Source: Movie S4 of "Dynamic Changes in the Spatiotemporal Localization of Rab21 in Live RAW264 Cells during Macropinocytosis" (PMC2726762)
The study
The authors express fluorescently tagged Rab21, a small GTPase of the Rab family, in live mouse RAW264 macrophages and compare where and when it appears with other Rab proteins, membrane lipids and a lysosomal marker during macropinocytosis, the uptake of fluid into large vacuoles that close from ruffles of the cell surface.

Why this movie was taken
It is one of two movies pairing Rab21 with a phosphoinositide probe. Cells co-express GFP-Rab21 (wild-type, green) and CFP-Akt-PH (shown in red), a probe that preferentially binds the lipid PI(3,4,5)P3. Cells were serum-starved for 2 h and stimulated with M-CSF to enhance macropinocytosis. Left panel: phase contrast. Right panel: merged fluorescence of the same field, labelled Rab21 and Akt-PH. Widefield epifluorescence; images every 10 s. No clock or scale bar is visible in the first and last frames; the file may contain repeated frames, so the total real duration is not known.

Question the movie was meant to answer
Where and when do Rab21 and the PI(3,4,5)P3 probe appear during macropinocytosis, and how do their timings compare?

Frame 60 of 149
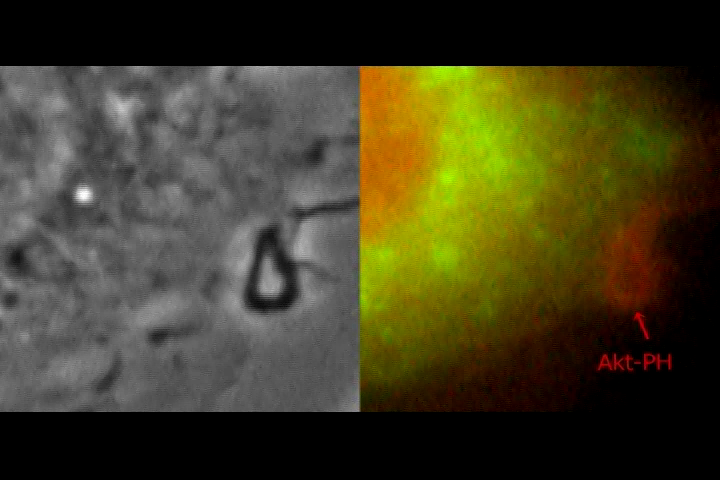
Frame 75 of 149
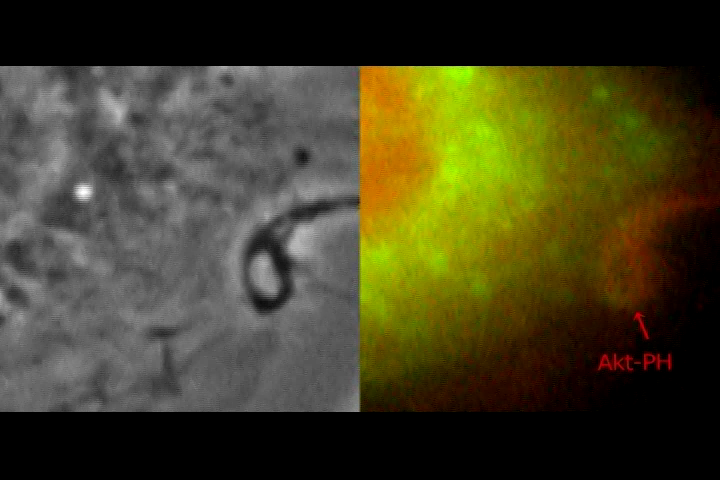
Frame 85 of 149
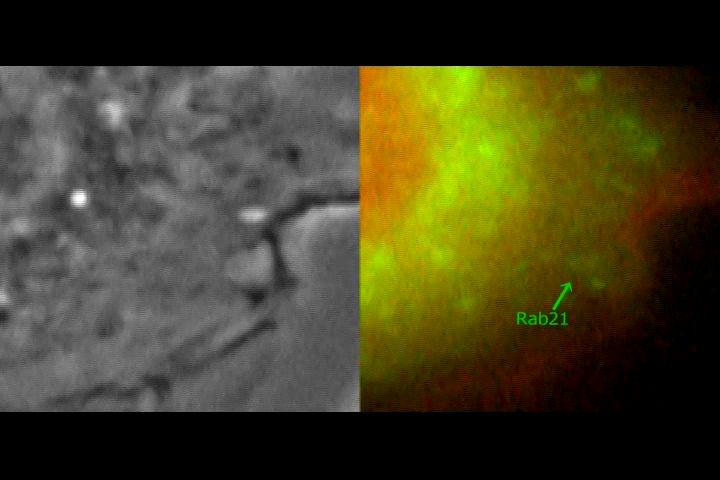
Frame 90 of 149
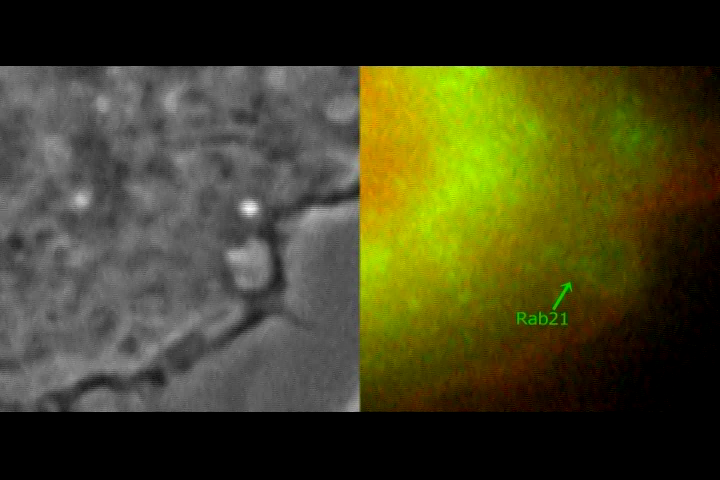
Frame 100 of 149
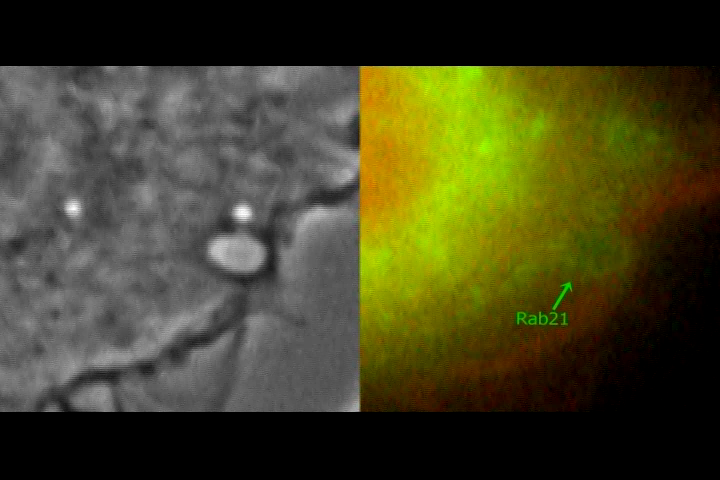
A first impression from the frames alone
PI(3,4,5)P3 probe surges after the cup has constricted, then is lost from the cup while the adjoining ridge keeps it. Frames: Akt-PH is modest on the ruffle and teardrop cup. It is strongest over the whole cup and neck around frames 65-67, resolves into a dimmer ring by 75-76, and no longer outlines the compartment by about 96, while the ridge touching the apex stays labelled. Rab21 does not jump with it. Inference: the peak comes after shaping, so it may mark closure or loss of diffusional exchange with the plasma membrane, followed by phosphatase action on the isolated membrane. Lipid surges at closing cups are known in other macrophages. The sharp split from a ridge that appears connected is the less expected part. Caveat: a narrowed, taller cup stacks membrane in widefield.

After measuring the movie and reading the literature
Lipid signal brightens closing cup, then disappears
In the one macrophage cup filmed, the signal from a lipid probe built up for about a minute and a half as the cup narrowed, then faded into the background within about 40-60 seconds, while a neighbouring fold brightened later and stayed partly labelled.

What cannot be tested comes first: this movie has one Akt-PH-labelled cup, no membrane marker and no fluid dye. Whether the cup was sealed, isolated by a barrier, or stripped by phosphatase is not visible.

A macrophage making a macropinosome folds its surface into a cup, narrows it and internalises it. Here the cup narrows until about 100 s and becomes a phase-bright vacuole at about 170-190 s. Each 10-s image is repeated about five times.

In this cup (1 of 1) the PI(3,4,5)P3 probe does peak at 130 s, frames 65-69, and then fade. Fixed-outline contrast climbs from 20 at 80 s to 45 and falls to 11 at 170 s; both changes exceed those at 113 placebo sites, and nuclear brightness is steady. Rab21 contrast does not jump. But this tops a ramp that began by 40 s.

Several measurements weaken a pure lipid reading. The margin-side rim barely brightens. Light fills the outline at the peak instead of drawing a ring, and raw red/green is almost flat, as height or stacking would give. The PLC-PH cup in Movie S3 (1 of 1) shows a smaller rise and a similar fall by the same measure. Still, raw Akt-PH in the cup falls while nearby background rises, so inward movement alone does not explain the loss.

The ridge (1 of 1) does not simply keep its label. It starts faint, brightens as the cup fades, peaks near 160 s and then drops by about a third. Rab21 contrast on it rises in parallel, and S3 has a similar bright ridge with another probe. A folded, active margin is enough. The 'split' is two time courses, not evidence of a barrier.

The decline begins at 140 s with the ring still dark, so the peak cannot be equated with sealing.

The source paper states that this lipid rises at closure and falls within minutes; Figure 4B shows this same cell at its peak and after loss, and Figure 8 draws the sequence. Neither addresses the ridge. Better-controlled studies already established the pulse: ratio imaging in M-CSF macrophages and light-sheet imaging with a membrane marker. A review covers cup confinement and lipid conversion.

Verdict: an ordinary PI3K pulse, already known, about 75% as the main explanation. The residue is the ridge's later brightening, seen once and confounded; I give 7% to a genuine handover of lipid.

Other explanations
1. Stacking or a taller cup in widefield as the main cause of the peak (about 20%; larger share of the early ramp). FOR: hand outline area shrinks about a third from 40 to 100 s; light fills the outline at the peak; margin-side rim hardly rises; raw red/green almost flat. AGAINST: outline nearly constant 110-130 s and Rab21 contrast flat, although Rab21 is not a membrane marker of the cup.
2. Fall caused only by the cup moving inward over a brighter cell background. FOR: PLC-PH falls the same way in S3. AGAINST: raw intensity inside the outline also falls, 102 to 72, while the cell-side background rises, 70 to 78. About 10% as the whole cause.
3. Lamp, bleaching or focus. AGAINST: stable nucleus, quiet placebo sites, stable phase sharpness 110-210 s. About 2%.
4. Barrier or scission separating cup from ridge. FOR: different time courses; cups restrict diffusion according to a review. AGAINST: continuity of membrane is unresolved, no dye or FRAP. Cannot tell.
5. Ridge brightness is a folded or active margin (about 70% for the ridge). FOR: Rab21 ridge contrast rises in parallel; S3 shows a similar ridge with PLC-PH, peak 71-80 over flanks 34-42. AGAINST: phase darkness of the ridge is steady from 120 s while red doubles.

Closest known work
Nearest: PMC4310286 (opened, passages). M-CSF macrophages, BtkPH ratio imaging: PIP3 spike peaks 20 s after ruffle closure, cup closure later. Same sequence, better controlled. Left as new: only the later brightening of the adjoining ridge (1 of 1), not mentioned in the passages read.
PMC8355319 (opened): membrane marker plus Akt-PH; ramp in ruffles, then intense transient recruitment around the nascent macropinosome, placed after sealing, which this movie cannot decide. Ruffles are also labelled.
PMC4179697 (review, opened): PIP3 rises after circular ruffle formation, cups restrict diffusion, ruffles carry less PIP3, disappearance coincides with PI(3,4)P2 formation.
PMC2726762 (source, opened): same cell in Fig 4B.
PMC5813501, PMC7614961 (not opened; search abstracts only): PIP3 domains in cups.

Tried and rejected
Automatic dark-ring segmentation failed in several images (frames 39-54, 74, 79); its areas and integrals were discarded for hand and fixed outlines. The first ridge measure clipped at the crop edge from 170 s and was redone; the 90, 100 and 260 s points in a check are not on the ridge and are ignored. Rim-minus-lumen was uninformative for clean rings in both movies (S3 between -7 and +19; S4 between -20 and 0 at 80-140 s), so it is used only to say that the peak is not a clean ring. The idea that the ridge simply keeps its label was rejected. The idea that the peak marks sealing is untested, not rejected. Lamp, bleaching and saturation were rejected. A second labelled cup was looked for in the red channel; none usable was seen in the frames viewed. Searches did not return the 2009 Yoshida or 2011-2012 Welliver papers themselves.

